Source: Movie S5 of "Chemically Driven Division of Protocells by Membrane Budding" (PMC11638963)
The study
The authors make cell-free protocell models, vesicles of a succinic acid-based fatty acid (C10, 2-decen-1-yl-succinic acid), and test how they respond to a chemical fuel, the carbodiimide EDC. EDC converts C10 to an oily anhydride, which is unstable in water and hydrolyses back to C10.

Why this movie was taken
It is one of several confocal movies following individual multilamellar C10 vesicles at a low fuel dose: 10 mM EDC in 200 mM MES buffer, pH 4.9 (C10 is 65 mM throughout the work). The dye is probably Nile Red, as in the related movies, though this caption does not name it; it fluoresces more strongly in oily phases than in lipid bilayers. Single panel; false colour shows intensity on the printed 0 to 255 scale (dark blue low, yellow-white high). The printed clock runs from 4.00 to 10.36 min, presumably counted from EDC addition; whether the digits after the point are decimals or seconds is unclear. Scale bar 20 µm.

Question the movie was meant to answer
Does the structure or brightness of a multilamellar vesicle change after a low dose of fuel, and if so how, where and when?

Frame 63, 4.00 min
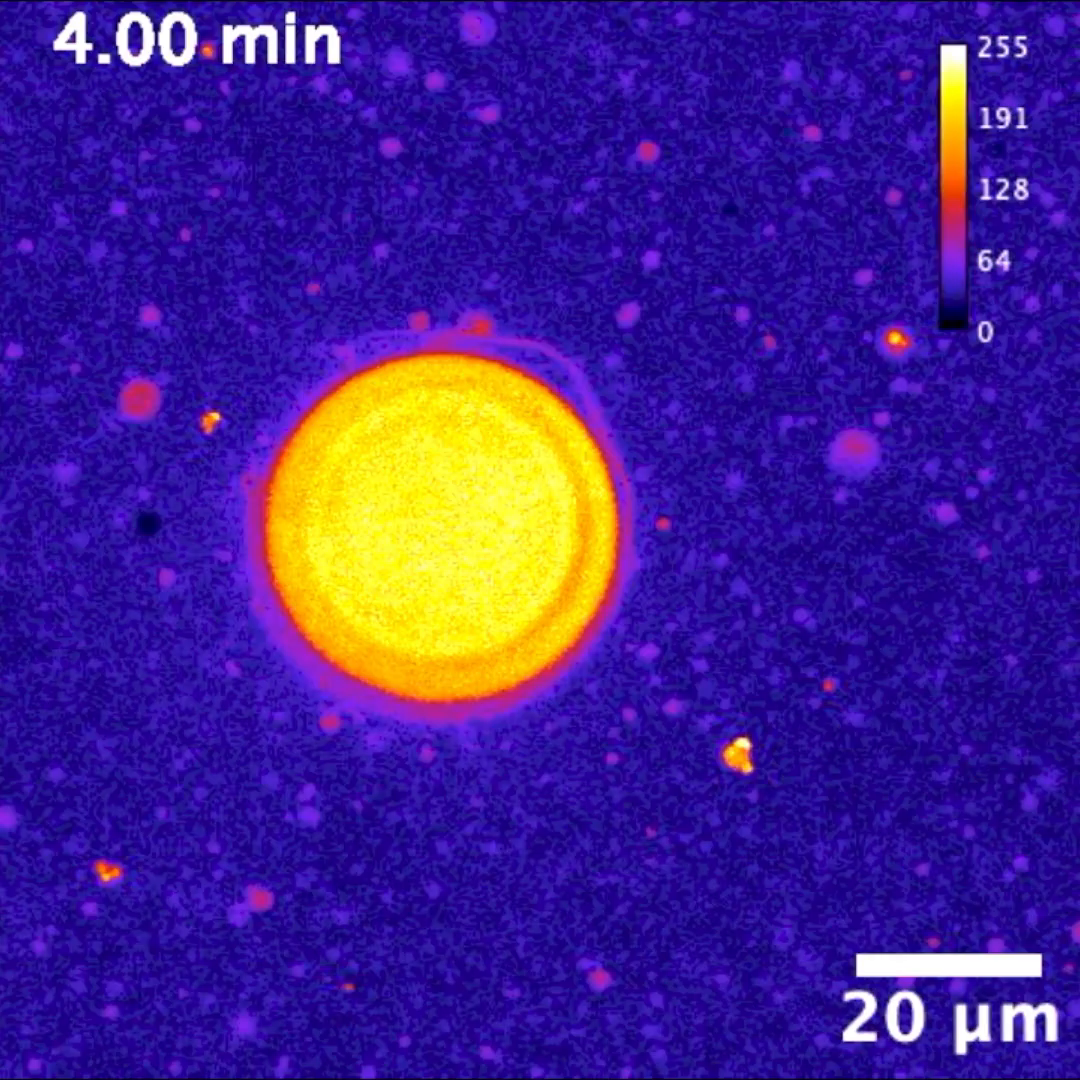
The C10 amphiphiles have packed into a large multilamellar vesicle, a ball of nested bilayers with water between them. Fatty acid bilayers generally need a mixture of charged and protonated headgroups, which pH 4.9 presumably provides here. EDC joins the two carboxylates of a C10 molecule into a cyclic anhydride, removing the charge and leaving an oily molecule that can dissolve among the tails or separate as droplets until water hydrolyses it back to C10. The experiment asks whether a small pulse of this oil, at most about 10 mM from 65 mM C10, alters the layered structure, and whether any change lasts.

At 4 min the vesicle is round, about 38 µm across and filled with dye-rich material, so membrane is probably stacked through most of its volume. Its lamellae are not uniform: a brighter core about 29 µm wide sits inside a somewhat dimmer shell, and a thin, faint membrane stands loosely off part of the surface. The core may hold denser lamellae or more anhydride; brightness alone cannot separate these. Small dim vesicles surround it, and a few intense clusters could be anhydride-rich droplets or lipid aggregates. Fuel has presumably already acted for minutes, so this is no unfuelled baseline.

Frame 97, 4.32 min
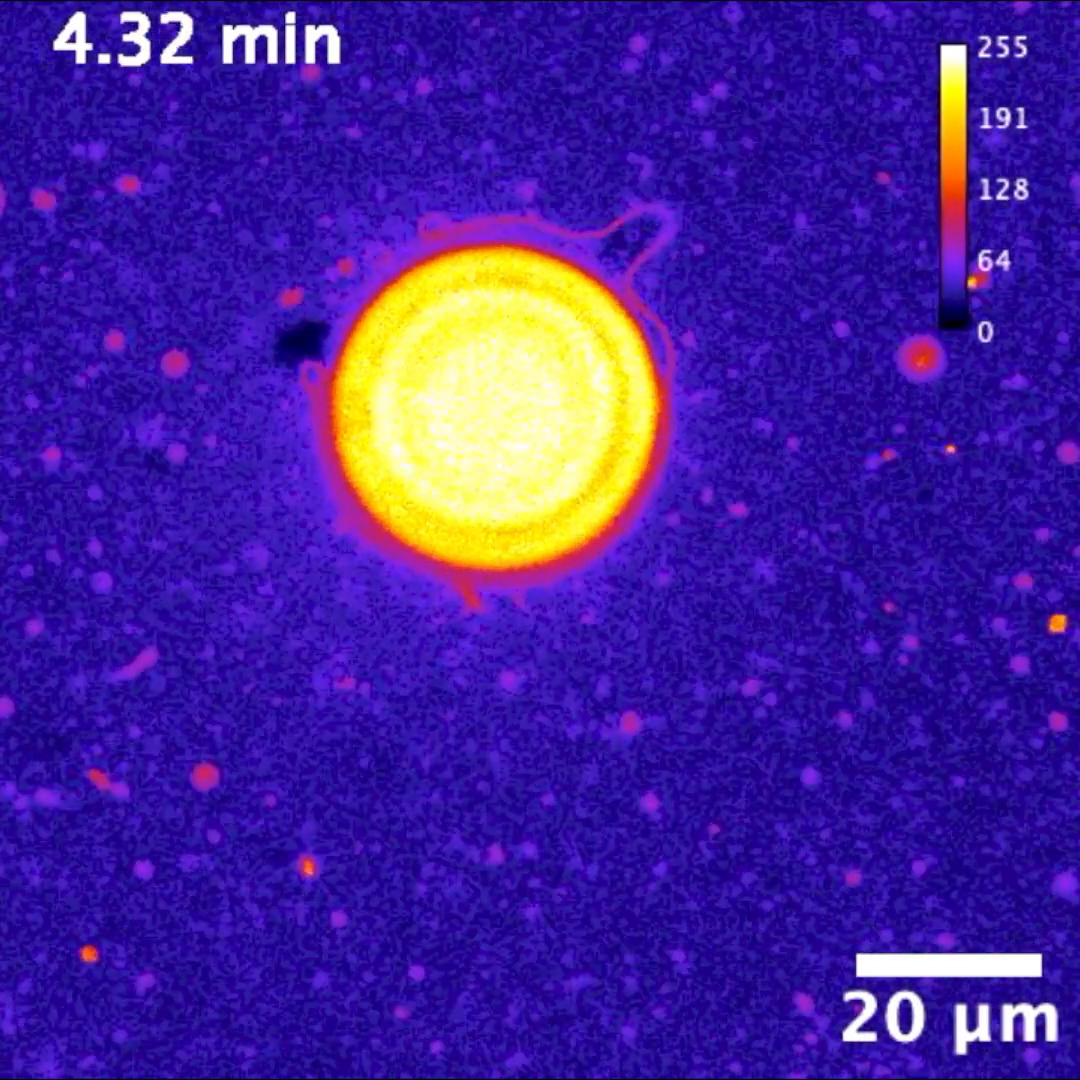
The vesicle's outermost membrane is loosening while the stacked lamellae beneath stay round and nested. A membrane that first stood off smoothly buckles into folds, and one of these becomes a pointed flap about 10 µm long. The flap then persists while the rest of the membrane keeps bending, so this membrane is fluid, under little tension and has more area than it needs to cover the surface. Short tags and small loops also stick out elsewhere. The extra area could come from C10 inserting as anhydride hydrolyses, from water leaving the space beneath, or from membrane that was already slack and is being pulled by flow; these frames cannot separate them.

The dense body looks brighter and narrower, about 35 µm, but its width falls, recovers and falls again, with brightness roughly opposite. That suggests shifting confocal sections through a sphere, so neither real shrinkage nor anhydride build-up is established, and the earlier 38 µm was only a section width.

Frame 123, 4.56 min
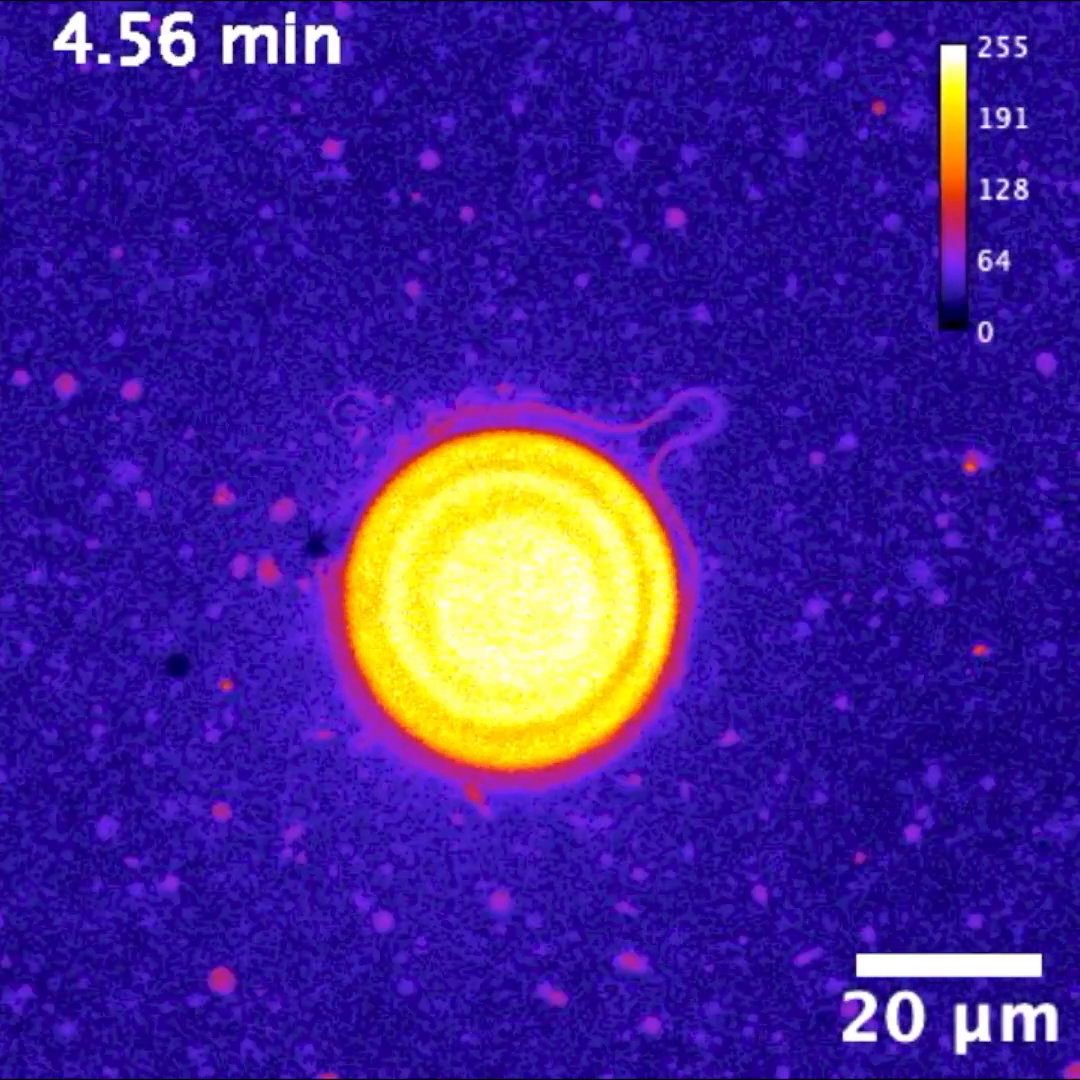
The vesicle keeps its architecture while its slack outer membrane goes on remodelling. The flap neither retracts nor pinches off: it rounds into a finger about 10 µm long with a blunt head and narrower base, the shape a fluid bilayer with spare area can relax into. A faint loop about 5 µm wide becomes visible farther along the surface. Vesicle and neighbours travel together, so its roughly 20 µm displacement is bulk flow or stage movement, not self-propulsion.

Inside, the nested organisation is clearer: a core about 17 µm wide, a dimmer band, a brighter ring and an outer shell, probably reflecting differences in lamellar packing or oil content. The body is slightly wider (36 µm) and dimmer, so a changed section could explain this without anhydride loss. A dye-poor pocket beside the surface dwindles from about 6 to 3 µm; it may be watery, but it too could be leaving focus.

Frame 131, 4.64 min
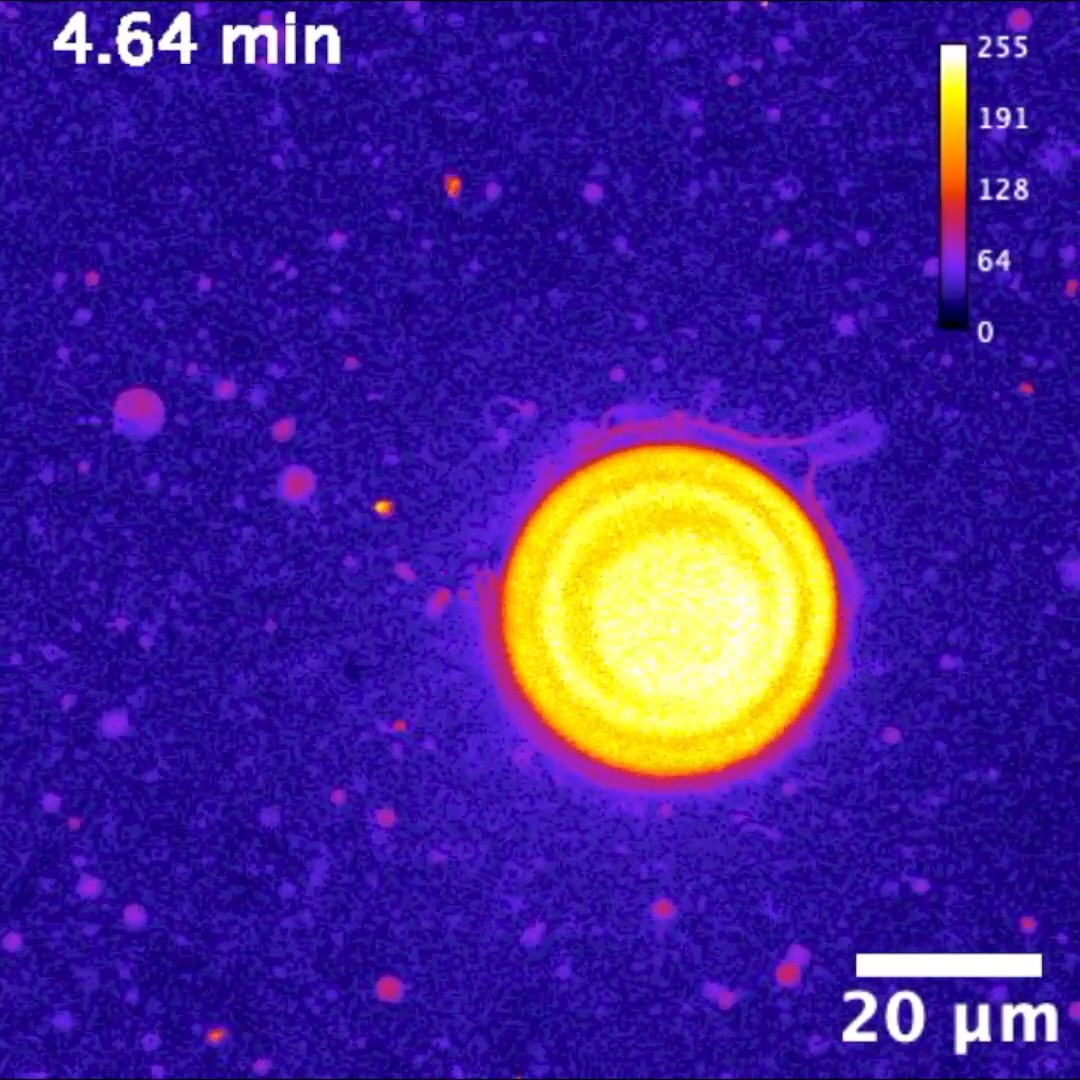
The stacked lamellae stay intact while the slack outer membrane keeps changing shape. The body remains round and about 36 µm wide at similar brightness, so this interval gives no sign of bulk swelling, shrinkage or anhydride build-up. The core has become slightly eccentric, leaving a wider dim band on one side than on the other. The nested layers may be sliding or rotating past one another, as water between fluid bilayers would allow, but a slightly different section through an uneven vesicle could look the same.

The finger leans over and its base narrows from roughly 4 to 2 µm, while its head flattens and blurs. It is still attached, so this is not fission, and the blur suggests that part of it has left the focal plane. The tag at the opposite pole and the dye-poor pocket also disappear, probably for the same reason. Vesicle and nearby particles travel about 17 µm together, so bulk flow or stage movement may be bending the finger.

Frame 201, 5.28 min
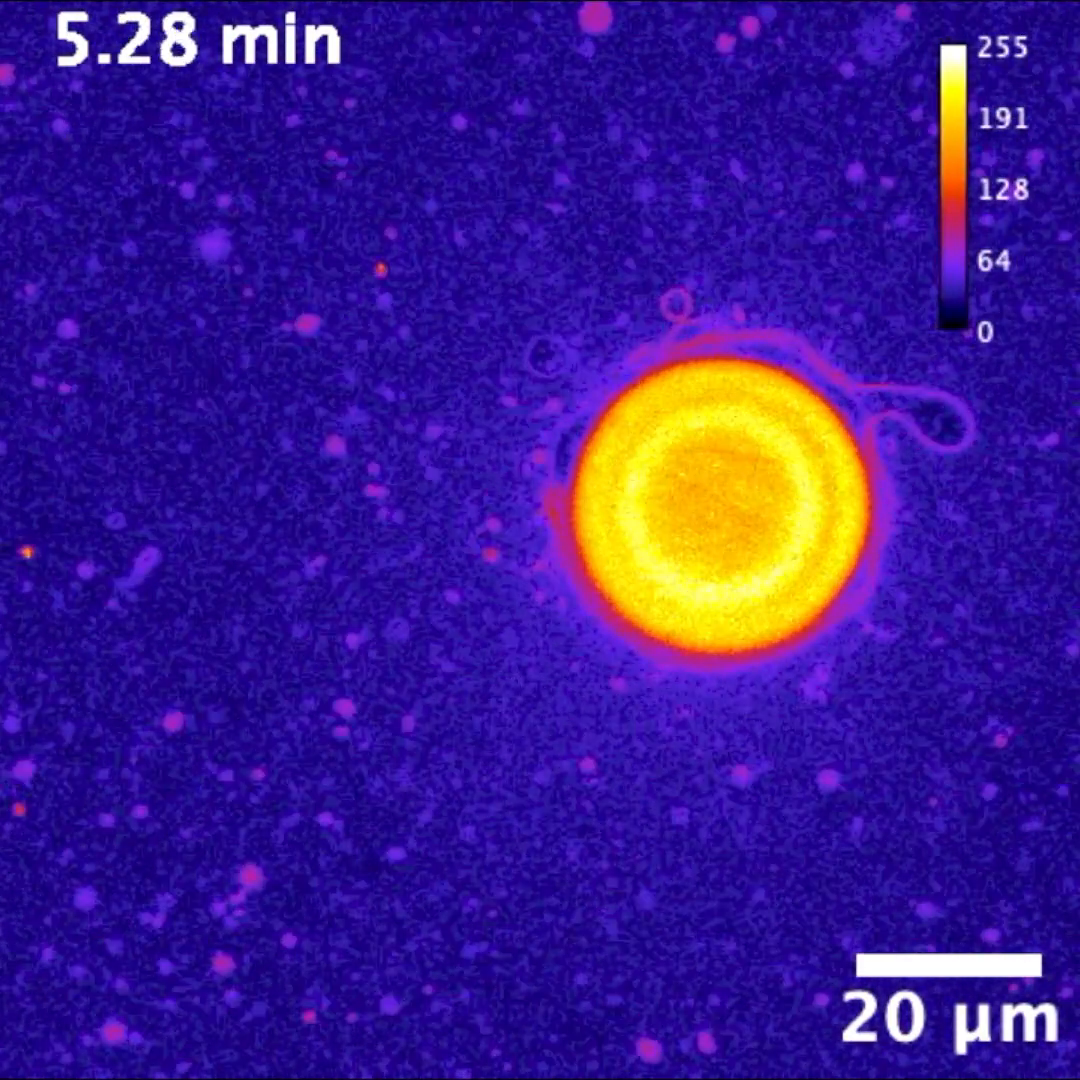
The vesicle's bright core shifts to one side and then disappears from view, while the nested lamellae around it stay intact. Between about 4.75 and 5.05 min the section holds at 35 µm, yet the core moves from about 2.5 to 3.3 µm off centre. At a steady 33 µm it then moves about 5 µm off centre, shrinks from 12 to 10 µm and is gone by 5.26 min. A slipping focus would change the outer width too, so the core itself has probably moved relative to the section, by sliding inside the shell or by the whole vesicle turning. The earlier narrowing of body and ring, from 36 to 35 µm and again to 33 µm, does fit a section farther from the equator.

The band around the core dims slightly more than the shell at matched width (about 7% against 3% at 35 µm). Looser or hydrated lamellae, or oil hydrolysing there, could explain this; less haze from the departing core could contribute. No material visibly escapes.

The finger stays attached and reaches about 12 µm, its blurred head now a sharp loop around a dye-poor, probably watery lumen. Small loops about 3 and 5 µm wide are clear nearby, showing that spare outer membrane persists; whether they are tethered is uncertain.

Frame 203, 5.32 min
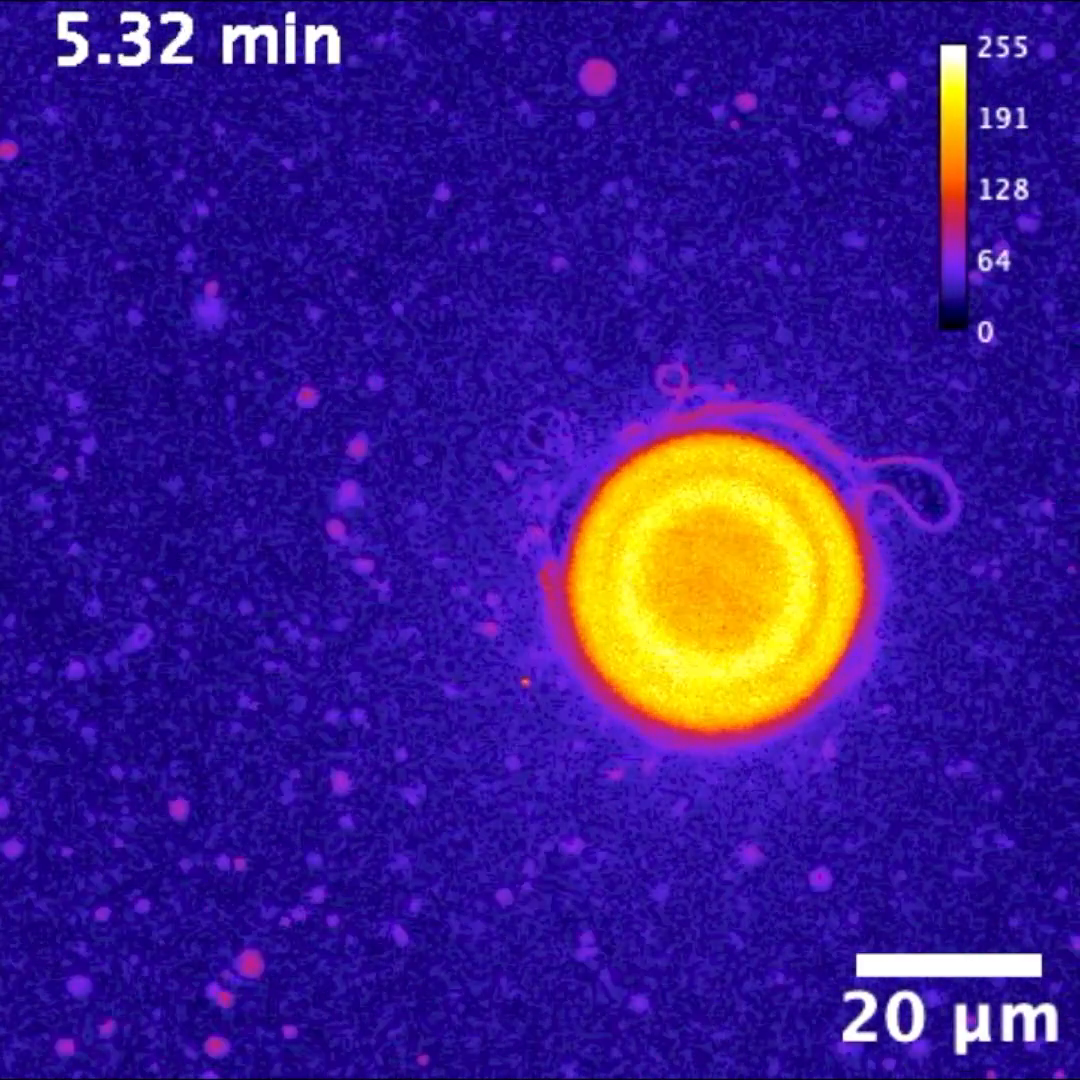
The vesicle keeps its nested lamellae almost unchanged, while its slack outer membrane keeps flexing. The body stays about 32 µm wide, with the same bright ring and similar shell brightness, so there is no sign of bulk swelling, shedding or loss of oily material. The centre becomes slightly darker and more even, a small change that fits the section settling just beyond the off-centre core but cannot rule out some local loss of dye-rich material.

The finger's head curls a little toward the body, but its neck stays open at about 2 to 3 µm and its lumen dye-poor, so it is bending rather than pinching off. A short stalk now joins the 3 µm loop to the membrane beneath, indicating that this loop, at least, is tethered. The fainter 5 µm loop also keeps its place beside the body, though shared flow could explain that: vesicle and neighbours all drift the same way, the vesicle by about 8 µm.

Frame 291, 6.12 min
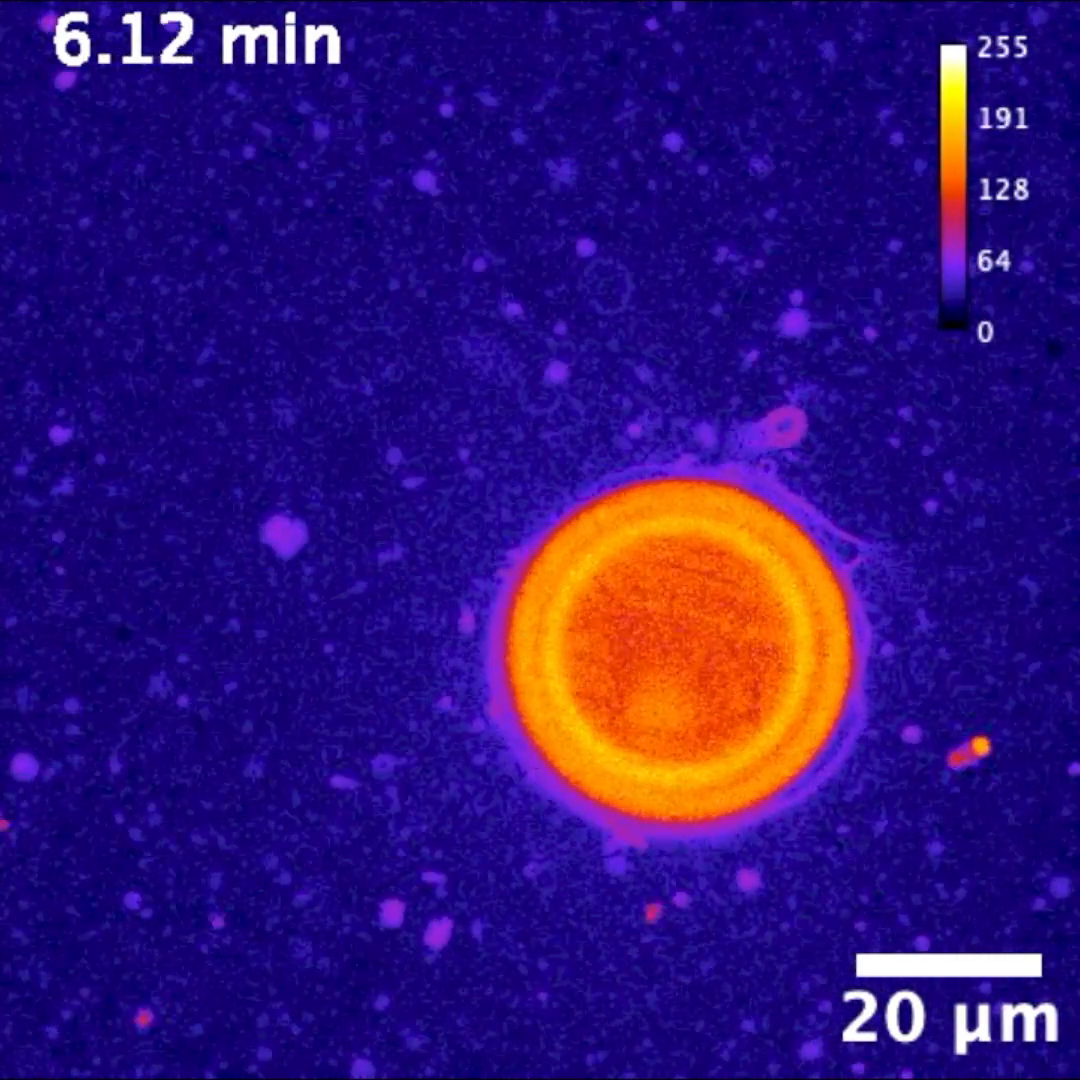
The vesicle's interior is becoming dye-poor relative to its outer layers while the nested lamellae stay whole. In sections of the same 32 to 33 µm width, the centre loses about a fifth of its signal between 5.28 and 6.00 min and the shell about 14%. Depth cannot explain that difference, nor can an even fading of the dye. The innermost region may be taking up water and loosening its lamellae, or losing oil as anhydride hydrolyses to C10.

A 38 µm section at 6.12 min now shows a dim centre about 25 µm wide inside a bright ring, with one small brighter patch about 8 µm off centre. A section of that width at about 4.2 min was brighter inside than in the shell. The patch lies on the side toward which the bright core last moved, so it is probably the core's edge rather than the remains of a core that dissolved. The width dips to about 29 µm near 5.6 min, returns to 33 to 34 µm and then jumps, so this is not steady swelling.

The finger's head appears as a closed loop, reconnects, then closes again before vanishing. The reconnection shows that its neck can leave focus, so fission is not established.

